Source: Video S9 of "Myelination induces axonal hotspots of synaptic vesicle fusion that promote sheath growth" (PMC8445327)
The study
The authors film synaptic vesicle fusion in single spinal cord neurons of living zebrafish larvae during the days when axons become myelinated, and ask how fusion and myelination relate in different neuron types.

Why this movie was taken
It shows one COPA neuron, a type whose myelination was not reduced in earlier work when vesicle fusion was blocked; reticulospinal neurons are the comparison. The larva (4–5 days old) is paralysed and mounted in agarose. The axon expresses SypHy, synaptophysin fused to four pH-sensitive pHluorins: it is quenched inside acidic vesicles and brightens when a vesicle fuses with the surface. Some reporter on the plasma membrane gives a steady glow that outlines the axon and its collateral branches. Single panel, raw fluorescence, shown in a false-colour scale not explained in the caption. The caption does not say what the white arrowheads mark. Clock in min:sec, 00:00 to 10:58, about 2 s per frame. Scale bar 5 µm.

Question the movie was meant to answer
Does SypHy fluorescence change over time in this COPA neuron, and if so where (main axon or collateral branches), how often and for how long?

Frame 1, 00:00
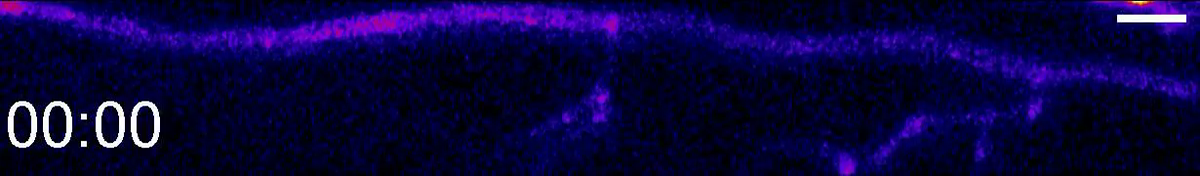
A COPA neuron, a commissural interneuron of the spinal cord, sends its long axon along the cord, and thin collaterals leave it toward probable synaptic partners. Along such axons, oligodendrocytes choose stretches to wrap in myelin; no myelin is labelled here, so its presence cannot be judged. Vesicles keep their interior acidic with a proton pump, which quenches the pHluorins of SypHy. When SNARE proteins fuse a vesicle with the plasma membrane, its lumen meets neutral extracellular fluid and SypHy brightens within milliseconds; the signal then fades as the protein is retrieved and re-acidified, or spreads away in the membrane. The movie asks whether this neuron fuses vesicles along the shaft, where myelin could form, or mainly on collaterals.

At 00:00 the neuron appears to be at rest. The surface glow traces a continuous axon and at least two collateral arbors, with no spot standing out as a clear fusion event. Small swellings on the collaterals, including one just off the shaft in the close-up, are probably presynaptic boutons, and their modest extra glow may be surface SypHy or simply more membrane. The brighter axon stretch could likewise reflect calibre or focus. One frame cannot separate standing signal from recent fusion, so this is the baseline.

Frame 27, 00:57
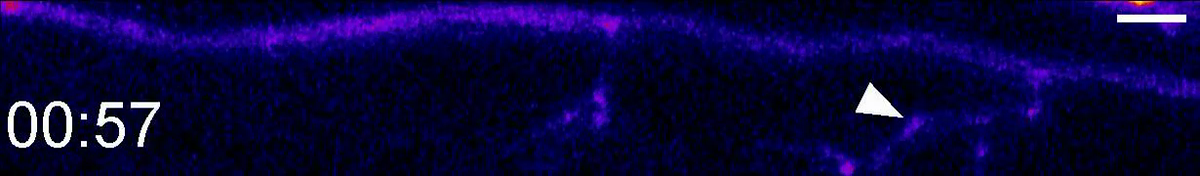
The axon is moving a carrier along its shaft while its release sites stay at rest. A faint packet of SypHy or of the membrane reporter starts in the bright shaft stretch at about 00:13, if not earlier, and travels past the less active arbor's side of the axon toward its far end, covering about 17 µm in the next 40 s. That is roughly 0.4 µm/s, slow for a motor-driven vesicle but steady and in one direction, so it is probably transport of a carrier whose interior is not fully acidic, and not fusion, which would brighten one place. The direction relative to the cell body cannot be told here. The stretch it leaves stays brighter than the rest, which favours calibre, focus or reporter density as the cause of its standing glow.

The collateral swellings keep a nearly constant glow, from extra membrane or SypHy resident on the surface, and not the fading tail of a fusion just before filming. The authors' arrowhead now points to a swelling partway along a collateral, probably a presynaptic bouton. Its SypHy signal is no brighter than before, so exocytosis cannot be claimed yet; the mark may announce a fusion about to happen.

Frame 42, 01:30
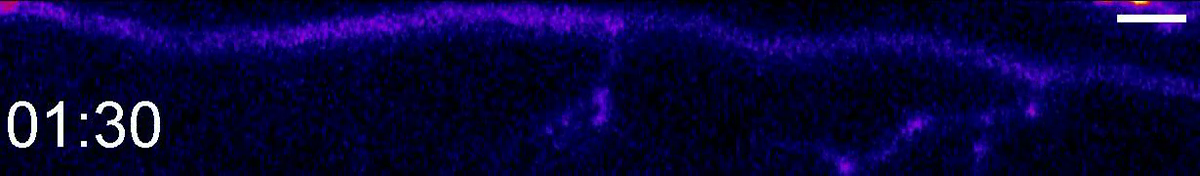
The marked collateral bouton releases vesicles, the first convincing fusion in this movie. Its SypHy signal is at rest through 01:08 and jumps within one frame, about 2 s, to roughly two thirds above rest at 01:10, as expected when acidic lumens open to neutral fluid. About half of that gain is gone in the next frame or two, a plateau lasts until about 01:25, and the bouton is near rest by 01:32. An early drop followed by a shoulder would fit SypHy spreading into neighbouring membrane first, with retrieval and re-acidification clearing the rest; a small further fusion around 01:23 could also help hold the shoulder. The outer bouton and the side twig do not rise with it, so a focus shift is unlikely. The arrowhead appeared about 13 s before the jump and has just gone at 01:30, so it is a cue for the event and not a time stamp.

On the shaft near the axon's far end, where the moving carrier had just passed, a small spot appears at about 01:02, stays in place and fades by 01:28. It is only about a quarter brighter than the axon there. It could be a vesicle fusing or a carrier that has paused, and the movie cannot separate these.

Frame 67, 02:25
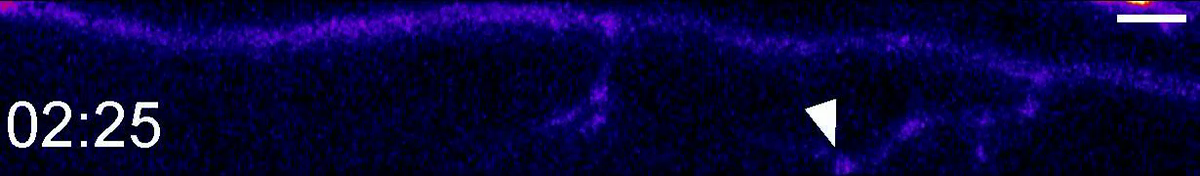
The main axon probably releases one or a few vesicles between the two arbors. A compact spot appears on the shaft there at about 02:10 and is still raised at 02:25, about a fifth to a quarter above the axon's own level. It keeps its position and the shaft on either side does not brighten, which argues against focus drift and against a passing carrier. No bouton is evident there, so this would be fusion away from the usual presynaptic sites. In reticulospinal axons the same reporter shows fusion along the shaft as well as on collaterals (PMC11427734). The signal is small, so a paused carrier that is not fully acidic remains possible.

The midway bouton has returned to rest after its fusion at 01:10, with no second rise. The arrowhead now marks the collateral swelling farthest from the shaft, probably another bouton, yet its signal at 02:25 is no higher than at 01:30. The earlier arrowhead appeared about 13 s before fusion, so release may follow here. The other arbor shows only small flicker.

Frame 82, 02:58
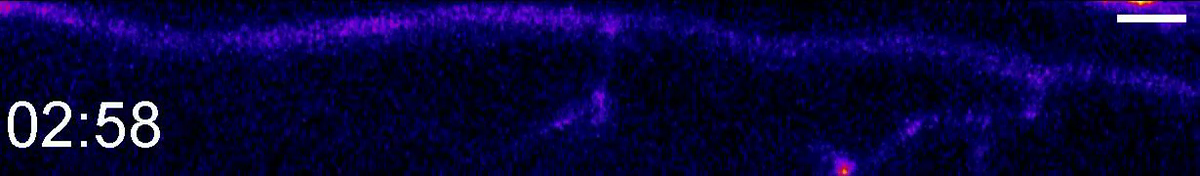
The bouton farthest out on the collateral now releases vesicles, in the largest fusion so far. Its SypHy signal is near rest at 02:34 and has almost doubled by 02:36, one frame later, as expected when vesicle lumens suddenly open to neutral fluid. The other boutons do not brighten with it, which argues against a general focus shift, although this bouton lies at the image edge, where a small drift could add some signal.

The glow then holds for over 20 s with only a shallow dip around 02:47. Retrieval and re-acidification after a single fusion often take tens of seconds at other synapses, so slow recovery could explain this plateau; so could further fusions replacing the retrieved protein. The midway bouton, which released more than a minute earlier, stays at rest. The two sites therefore act separately, which suggests local, probabilistic release, since a spike would probably invade the whole arbor but need not trigger every bouton.

The spot on the shaft between the arbors stays raised until about 02:42 and then returns to the axon's ordinary level. It lasted about half a minute in one place, which fits a slowly cleared fusion better than noise.

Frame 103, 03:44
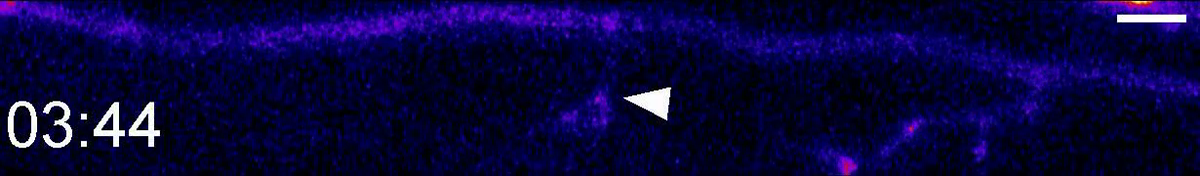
The outer bouton partly recovers from its fusion and then begins to rise again. Its SypHy signal falls from 02:58 to about 03:10, lingers at a moderate level, and is lowest, close to rest, at 03:35 to 03:37. By 03:44 it has climbed back to nearly half of its earlier gain. An early fall with a slow tail would fit SypHy spreading into neighbouring membrane while endocytosis and re-acidification clear the rest. The climb suggests that another vesicle or two has fused before recovery was complete. A focus change is less likely as the main cause, because the shaft stays constant and the midway bouton rises only slightly, but this bouton sits at the image edge and a small contribution cannot be excluded.

The twig's terminal swelling only flickers, and its dimness at 02:58 looks like noise or focus, so no release is established there.

The arrowhead now marks the swelling at the top of the other collateral's arbor. Its SypHy signal has not risen lastingly. The shaft shows no new spot.

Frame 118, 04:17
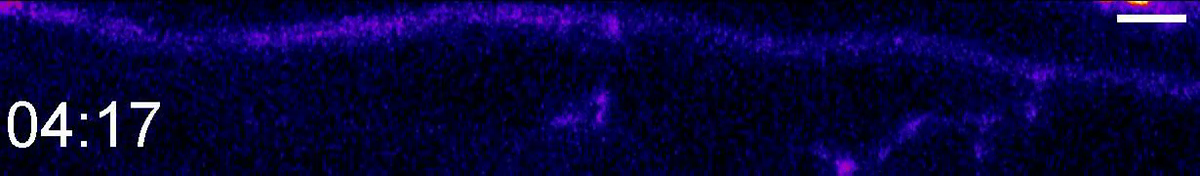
The marked swelling on the other collateral releases vesicles, a second arbor taking part. Its SypHy signal is near rest at 03:51, rises within about 4 s to a compact spot by 03:55, roughly a third to a half above rest, and then declines slowly, remaining a little raised at 04:17. The swelling just below it and the nearby side process brighten within the next several seconds while the first spot weakens. That order fits SypHy spreading through the connected membrane; in cultured neurons synaptophysin spreads after single fusions at about 0.2 µm²/s (PMC5974336). A focus change within this small arbor could produce part of the same pattern.

The outer bouton on the first arbor reaches a second, smaller peak at about 03:46 to 03:48, so it probably fused again before recovering fully, and then declines slowly through 04:17. Its new rise began more than 10 s before the other arbor's, so the two were not released in one volley.

The shaft at this collateral's base looks slightly brighter from 04:04 to 04:17, but by no more than its usual flicker. The side twig's terminal spot shows no lasting rise.

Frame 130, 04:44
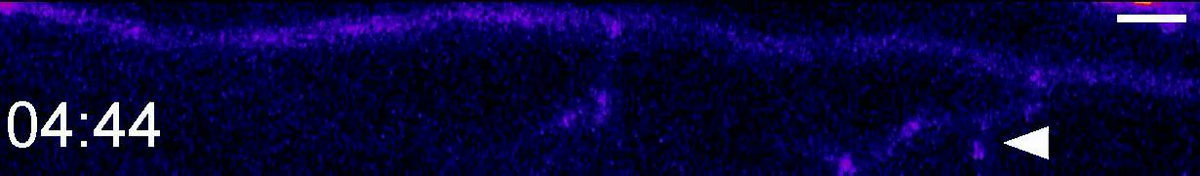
The neuron starts no new release in this interval and clears what it exposed earlier. The outer bouton's SypHy signal steps down at about 04:19 and is then only a little above rest, so its second episode lasted about 40 s. On the other arbor the marked swelling loses the rest of its raised signal, apart from a brief speck around 04:22. Both declines fit retrieval and re-acidification working over tens of seconds, with spread along the membrane probably helping.

The authors' arrowhead now marks the terminal swelling of the side twig, probably another bouton. Its SypHy signal varies from frame to frame, with a small spot at 04:26, but its average stays at the resting level through 04:44, so release there is not established. Earlier arrowheads preceded their events by about 13 s, so a fusion may follow.

The shaft only flickers.

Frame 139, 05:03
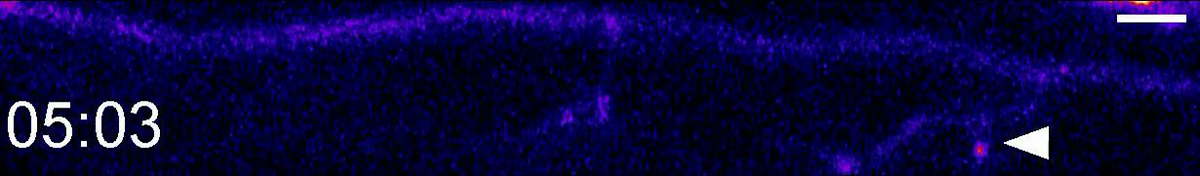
The terminal swelling on the side twig now releases vesicles, in proportion the strongest fusion so far, which supports calling it a bouton. Its SypHy signal is at rest through 04:52, jumps within one frame to about two thirds above rest by 04:55, and has doubled by 04:58, staying high through 05:03. So steep a rise fits acidic vesicle lumens opening to neutral fluid, and the second step could be a further vesicle or simply noise. The neighbouring boutons and the twig's stem do not brighten with it, so a focus shift is an unlikely cause.

The signal remains compact for at least 8 s, so most of the exposed SypHy probably stays at the bouton and has not yet been retrieved and re-acidified.

The arrowhead again preceded the event by about 13 s. The outer bouton is close to rest, and the midway bouton and the shaft only flicker. This is the third bouton on this arbor to release, each at its own time.

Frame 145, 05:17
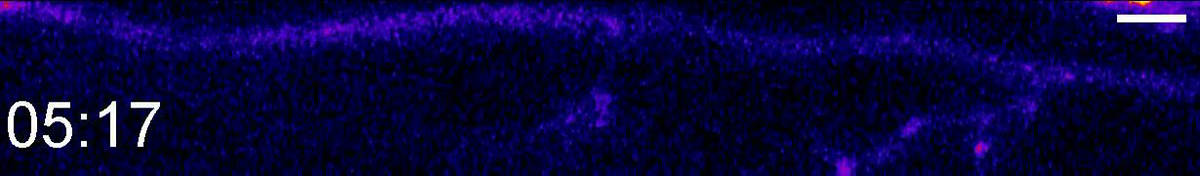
The twig's terminal bouton keeps fused-vesicle SypHy at its surface throughout this interval. Its signal is high from 05:03, is brightest at 05:08 to 05:10, more than twice its resting level, and remains well raised at 05:17, with single-frame dips that do not last. The 05:08 peak may mean that another vesicle or two fused on top of the first release, topping up the signal while retrieval and re-acidification worked against it, but a step this size in such a small spot could also be noise. The elevation has lasted at least 22 s. It resembles the outer bouton's plateau more than the midway bouton's release at 01:10, which had lost about half of its gain within a few seconds.

The glow stays compact, so little SypHy seems to escape along the twig. The outer and midway boutons show no matching rise, and the shaft only flickers, so release remains confined to a single bouton.

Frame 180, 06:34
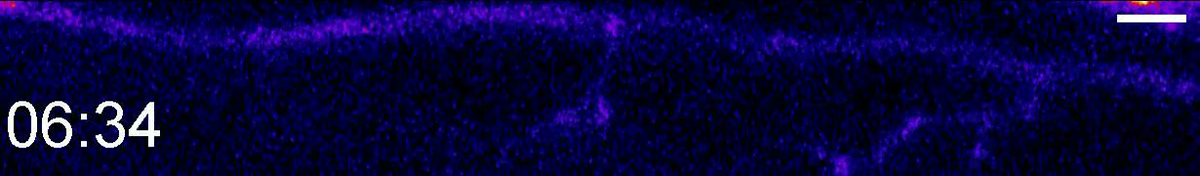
The twig's terminal bouton clears most of its surface SypHy in this interval. Its signal stays high until about 05:25, falls to roughly half of its gain by 05:32, lingers slightly raised, and is at rest from about 05:57. From the peak at 05:08, the decline is described reasonably well by a single decay with a time constant of about 20 s, as expected for retrieval and re-acidification; late top-up fusions could add to the initial hold but are not needed. The twig's stem shows no clear front of spreading signal, though a faint spread would be lost in noise.

The swelling at the collateral's first bend, just off the shaft, glows about a quarter above its recent level from 05:17 to about 05:35. One vesicle could do this. However, the marked swelling on the other arbor rises slightly at the same time, so a small change of focus is as likely. The outer and midway boutons show no new lasting rise, and the shaft only flickers, so the neuron is back near rest.

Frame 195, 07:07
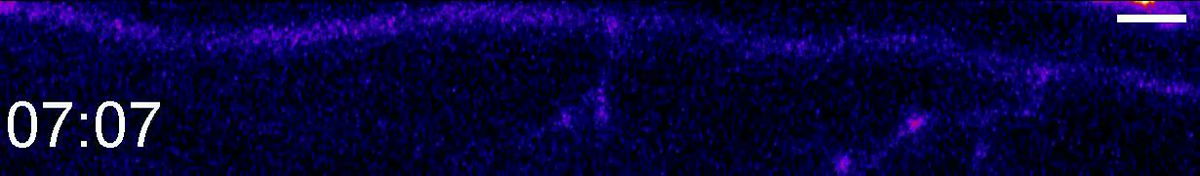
The midway bouton on the busiest collateral releases vesicles for the second time, having first released at 01:10. Its SypHy signal is at its resting level through 06:53, rises within a frame or two to a compact bright spot by 06:58, about two thirds above rest, and is still high at 07:07. So quick a rise fits vesicle lumens opening to neutral fluid. After the first release this bouton had lost about half of its gain within two frames, whereas now it keeps most of it for at least 10 s. More vesicles, further fusions topping up the signal, or slower retrieval could each explain that. The shaft far from the arbors does not brighten, so a general focus shift is unlikely to be the cause.

The outer bouton and the branch point on the shaft rise by roughly a tenth to a fifth at about the same time. These changes are close to the usual flicker and may come from a slight focus change, so release there is not established. The twig's terminal bouton only flickers. A bouton that fuses twice in about six minutes shows that an active site can be reused.

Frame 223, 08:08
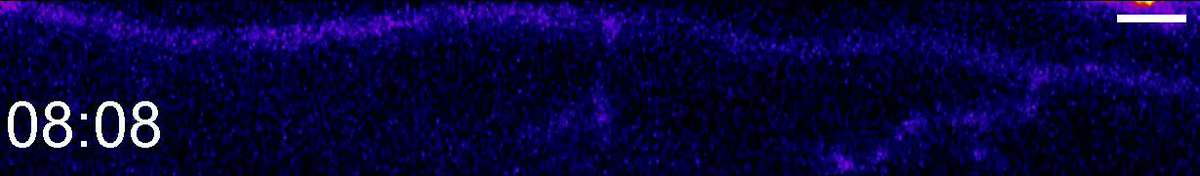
The midway bouton retrieves and re-acidifies the SypHy it exposed at about 06:56, returning to rest over the next minute. Its signal is still high at 07:18, moderately raised through 07:37 to 07:57, and by 08:08 is at or below its level before the jump. The decline has a time constant of nearly 40 s. The same bouton cleared its first release, at 01:10, within about 22 s, so recovery here is not a fixed property of the site. A larger batch of vesicles, small fusions during the decline, or retrieval machinery that is busier now could lengthen it. Some SypHy may also leak along the branch, although no spreading front is visible, and bleaching could add a little to the decline.

No other bouton steps up: the outer one stays near rest and the twig's terminal spot only flickers. The shaft, including the modestly bright base of the other collateral, shows no lasting rise, so the neuron is quiet again.

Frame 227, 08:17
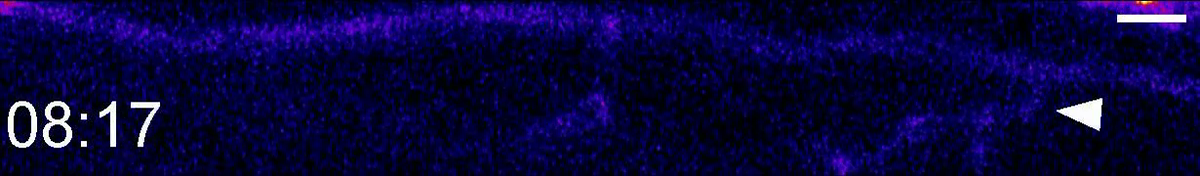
The neuron stays at rest for these few seconds, with no new fusion on the shaft or the collaterals. The authors' arrowhead now picks out the first stretch of the most active collateral, just after it leaves the axon. A faint swelling there, at the bend, flickers from 08:10 to 08:15 and is no brighter at 08:17, so its SypHy reports only standing surface signal so far. Earlier arrowheads appeared before their candidate rises, so release may follow here. A rise would add a site on this arbor closer to the shaft than the others, though still on the branch.

The midway bouton remains near its resting level, so the SypHy it exposed at about 06:56 appears largely cleared and no further fusion has replaced it. The outer bouton keeps its weak glow, and the twig's terminal and the other arbor only flicker.

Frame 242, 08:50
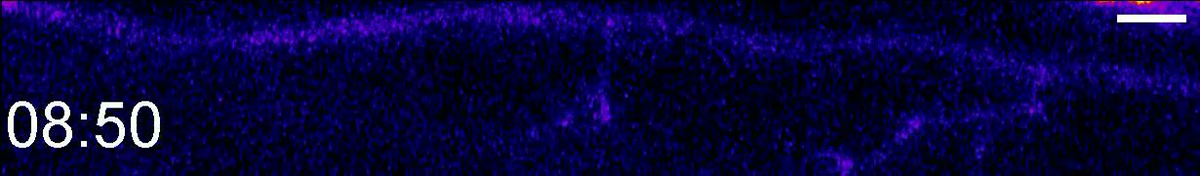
The neuron releases at two places within about 5 s, one on a collateral and one on the main axon. The swelling at the collateral's first bend is at rest at 08:22 to 08:24, rises by 08:28 to well over half above rest, stays high to 08:35 and is modestly raised at 08:50. It is probably a fourth bouton active on this arbor, and the closest to the shaft.

The second, which the authors do not mark, lies on the shaft about 4 µm from the base of the other collateral. No glow stands out there at 08:31. A compact spot appears by 08:33, is at its brightest by 08:37, when the axon there is more than half brighter than before, and still leaves a trace at 08:50. Between those times it widens along the axon to about 2 to 3 µm while its total signal hardly changes, and only then fades. That order shows exposed protein spreading in the axon membrane before retrieval and re-acidification clear it, as expected where no bouton holds SypHy in place. Shaft on either side does not step up, so focus cannot explain it. It is the most convincing fusion on the main axon so far.

The two sites are more than 25 µm apart along the axon. A shared spike is possible, but so is chance. The midway and outer boutons do not step up.

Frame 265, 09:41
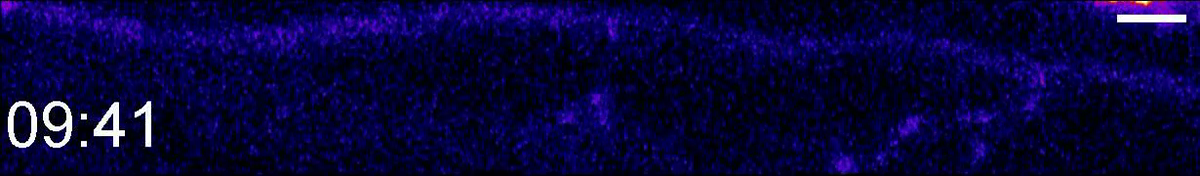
The main axon probably releases again, this time about 10 µm beyond the busier arbor. SypHy there is at the axon's ordinary level until about 08:55, rises to nearly a third above it, is strongest around 09:08 and fades by about 09:35. A rise this gradual is less typical of fusion than the sudden jumps at the boutons. The spot may also shift by up to about 1 µm in its first seconds, so a slowing carrier remains possible. The hold of more than half a minute and the local confinement favour vesicles fusing at the surface, perhaps more than one in succession.

The earlier shaft spot near the other collateral has vanished by about 08:57, roughly 25 s after it appeared. The bouton at the collateral's first bend has merged into the dim branch by 09:08, so it was raised for roughly 20 to 40 s; small flickers afterwards, as at 09:23, do not last. Both ranges fit endocytosis and re-acidification helped by spread in the membrane.

The stem and the branch point on the shaft glow at 08:59 and again at 09:41, by too little to establish release. The midway and outer boutons, the twig and the other arbor show no lasting step.

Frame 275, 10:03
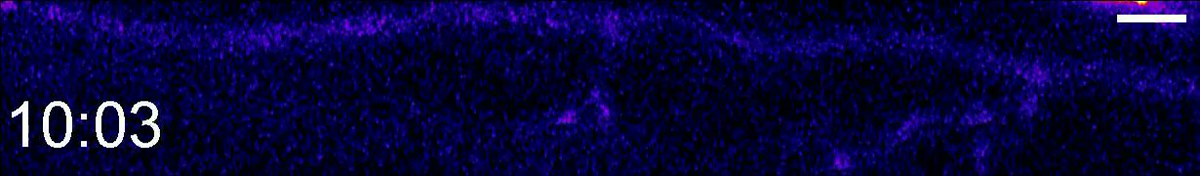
The neuron stays close to rest, with no fusion that stands clear of the noise on the shaft or the collaterals. The twig's terminal bouton, slightly fuller at 09:41, shows only a small speck at 09:45 and is faint by 09:56, so that fullness was not lasting release.

The best candidate is the branch point where the busier collateral leaves the shaft. Its signal is about a fifth above its recent level from roughly 09:47 to 10:03, with a one-frame dip at 09:49. One vesicle fusing there could hold the signal this long. However, the branch point has glowed and dimmed by similar amounts before, and it is thicker than the rest of the axon, so standing surface signal moving in and out of focus explains it equally well.

On the other arbor, the tip of its short side process is a little brighter at 10:03, but it was also visible at 09:41, so flicker or focus can explain it. The outer bouton keeps its weak glow, which may be standing surface SypHy.

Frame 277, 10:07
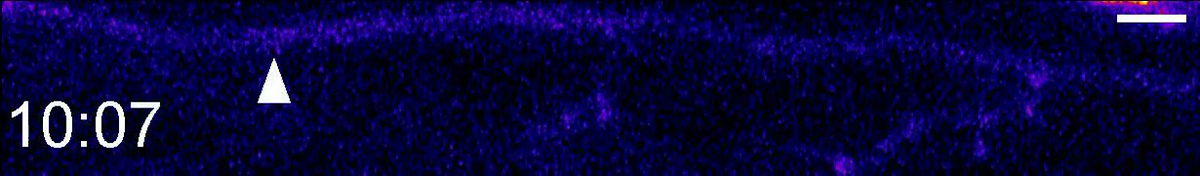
The neuron shows no established fusion in these 4 s, but the authors' arrowhead now marks the main axon for the first time, on the shaft stretch beyond the less active arbor. SypHy there is no brighter at 10:07 than at 10:03, only the grainy, standing glow of the axon surface. Earlier arrowheads came about 13 s before their events, so release may follow. A compact rise that holds would be a further fusion on the shaft, after the clear one near the other collateral at 08:33 and the weaker candidates. The shaft is the part of the axon that oligodendrocytes could wrap, so repeated release there would mean that vesicles fuse away from the collateral boutons as well as on them.

The possible release at the tip of the other arbor's side process does not hold up: its signal shrinks by 10:05 and is dim at 10:07, too brief for the slow recovery seen after clear fusions here. The outer bouton looks slightly fuller at 10:05 and 10:07, but within its usual flicker.

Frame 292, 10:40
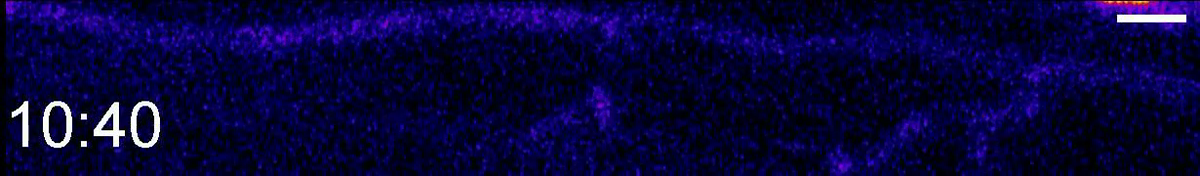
The main axon releases one or a few vesicles at the marked stretch of shaft. SypHy there is hardly raised through 10:15, steps up to a compact spot by 10:18 to 10:20, about a third above the axon's level, stays raised through 10:31, then becomes dimmer and more diffuse. At 10:40, with the arrowhead gone, a modest broad glow remains. The size and hold of the rise exceed the shaft's usual flicker, and neighbouring shaft does not brighten equally, which argues against a general focus shift.

The signal is weaker than in the clearest bouton events and than the shaft release at 08:33. Its fading fits SypHy spreading along the axon membrane, where no bouton is evident to hold it, with retrieval and re-acidification contributing. Whether this stretch is myelinated or contacted by an oligodendrocyte is unknown.

The outer bouton glows about a fifth above its recent level from about 10:14 to 10:36, and the other arbor is slightly raised too. These small shared rises may be a slight focus change, or a weak release at the outer bouton in the same seconds as the shaft's; the movie does not separate them.

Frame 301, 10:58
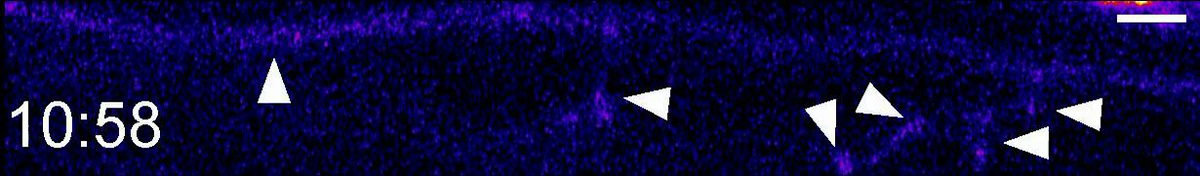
The neuron ends the movie near rest, with its last shaft release almost cleared. SypHy at that stretch is slightly raised at 10:42, then merges into the ordinary axon glow from 10:47, so the elevation lasted roughly 25 to 30 s, consistent with retrieval, re-acidification and spread along the membrane. The twig's terminal bouton brightens for a frame or two at 10:51 and weakens by 10:58; one vesicle could do this, but so could its usual flicker.

Six arrowheads now appear together over the final image, so they summarise the authors' marked sites: one on the shaft, four on the busiest collateral arbor and one on the other. Each of these sites had a rise shortly after its own arrowhead. The marks leave out the midway bouton's second release at 06:56 and the shaft release at 08:33, so they do not list every rise.

Over 11 minutes this neuron fuses vesicles about once a minute, at collateral boutons and also on its shaft, for about 20 s to over a minute each. In earlier work, blocking release in such neurons left their myelin normal (PMC4906267). If the shaft rises here are true fusion, that result would not be because their axons lack it, but one cell with unlabelled myelin cannot settle this.

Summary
In this COPA neuron, vesicles keep SypHy dark in their acidic lumens. Fusion exposes it to neutral fluid, and the signal then falls as the protein is retrieved and re-acidified or spreads in the membrane. In the first minute a faint carrier travels along the shaft at about 0.4 µm/s. The midway bouton of the busier arbor then releases at 01:10 and recovers by 01:32. The shaft between the arbors glows locally from 02:10 to 02:42. The outer bouton releases at 02:36 and probably again around 03:46. The other arbor releases at 03:55. The side twig's terminal bouton releases at 04:55 and clears by about 05:57. The midway bouton releases a second time at 06:56 and recovers over a minute. The first-bend bouton follows at 08:28, and the shaft near the other collateral at 08:33. Weaker shaft rises follow beyond the busier arbor (08:57 to 09:35) and at the marked stretch (10:18 to 10:47). The standing glow of the axon falls by roughly 40% over the movie, probably through bleaching, since the field hardly shifts sideways.

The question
Yes, SypHy changes over time, on collaterals and on the main axon. On the collaterals I find six clear rises (01:10, 02:36, 03:55, 04:55, 06:56, 08:28) and one probable one (03:46). On the shaft I find two clear rises (08:33, 10:18), two probable ones (02:10, 08:57) and one doubtful spot (01:02). That is about one a minute. Rises last from about 20 s to over a minute, and two boutons are used more than once. The authors mark six sites, one of them on the shaft; the other shaft rises and the 06:56 release are not marked, so my count may exceed theirs. Noise, focus and carriers that are not fully acidic limit the weaker cases. One cell without labelled myelin or a reticulospinal comparison cannot show how fusion relates to myelination.

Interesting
1. The same bouton recovers at different speeds: within about 22 s after 01:10, but over about a minute after 06:56, although the two rises are of similar size. Top-up fusions, a different number of vesicles or slower retrieval could explain this. I am fairly sure of the difference, not of the cause. Faster imaging of repeated events, with re-acidification blocked, would separate late fusion from slow retrieval.

2. The shaft release at 08:33 widens along the axon while its total signal holds, then fades. SypHy probably spreads freely where no bouton holds it, at a pace compatible with the diffusion measured in cultured neurons (PMC5974336). Confidence is moderate, from one event. Co-labelling an active-zone protein and repeating the imaging with fusion blocked by a toxin would test it.

3. The neuron fuses vesicles on its shaft, yet in earlier work its myelination did not need vesicle release (PMC4906267), whereas reticulospinal axons both release along the shaft and depend on it (PMC11427734). Perhaps the shaft rate is too low, the cargo differs, or oligodendrocytes on this axon respond to other cues. Confidence is low. Imaging SypHy with a myelin reporter in many COPA and reticulospinal axons, scored the same way, would test it.

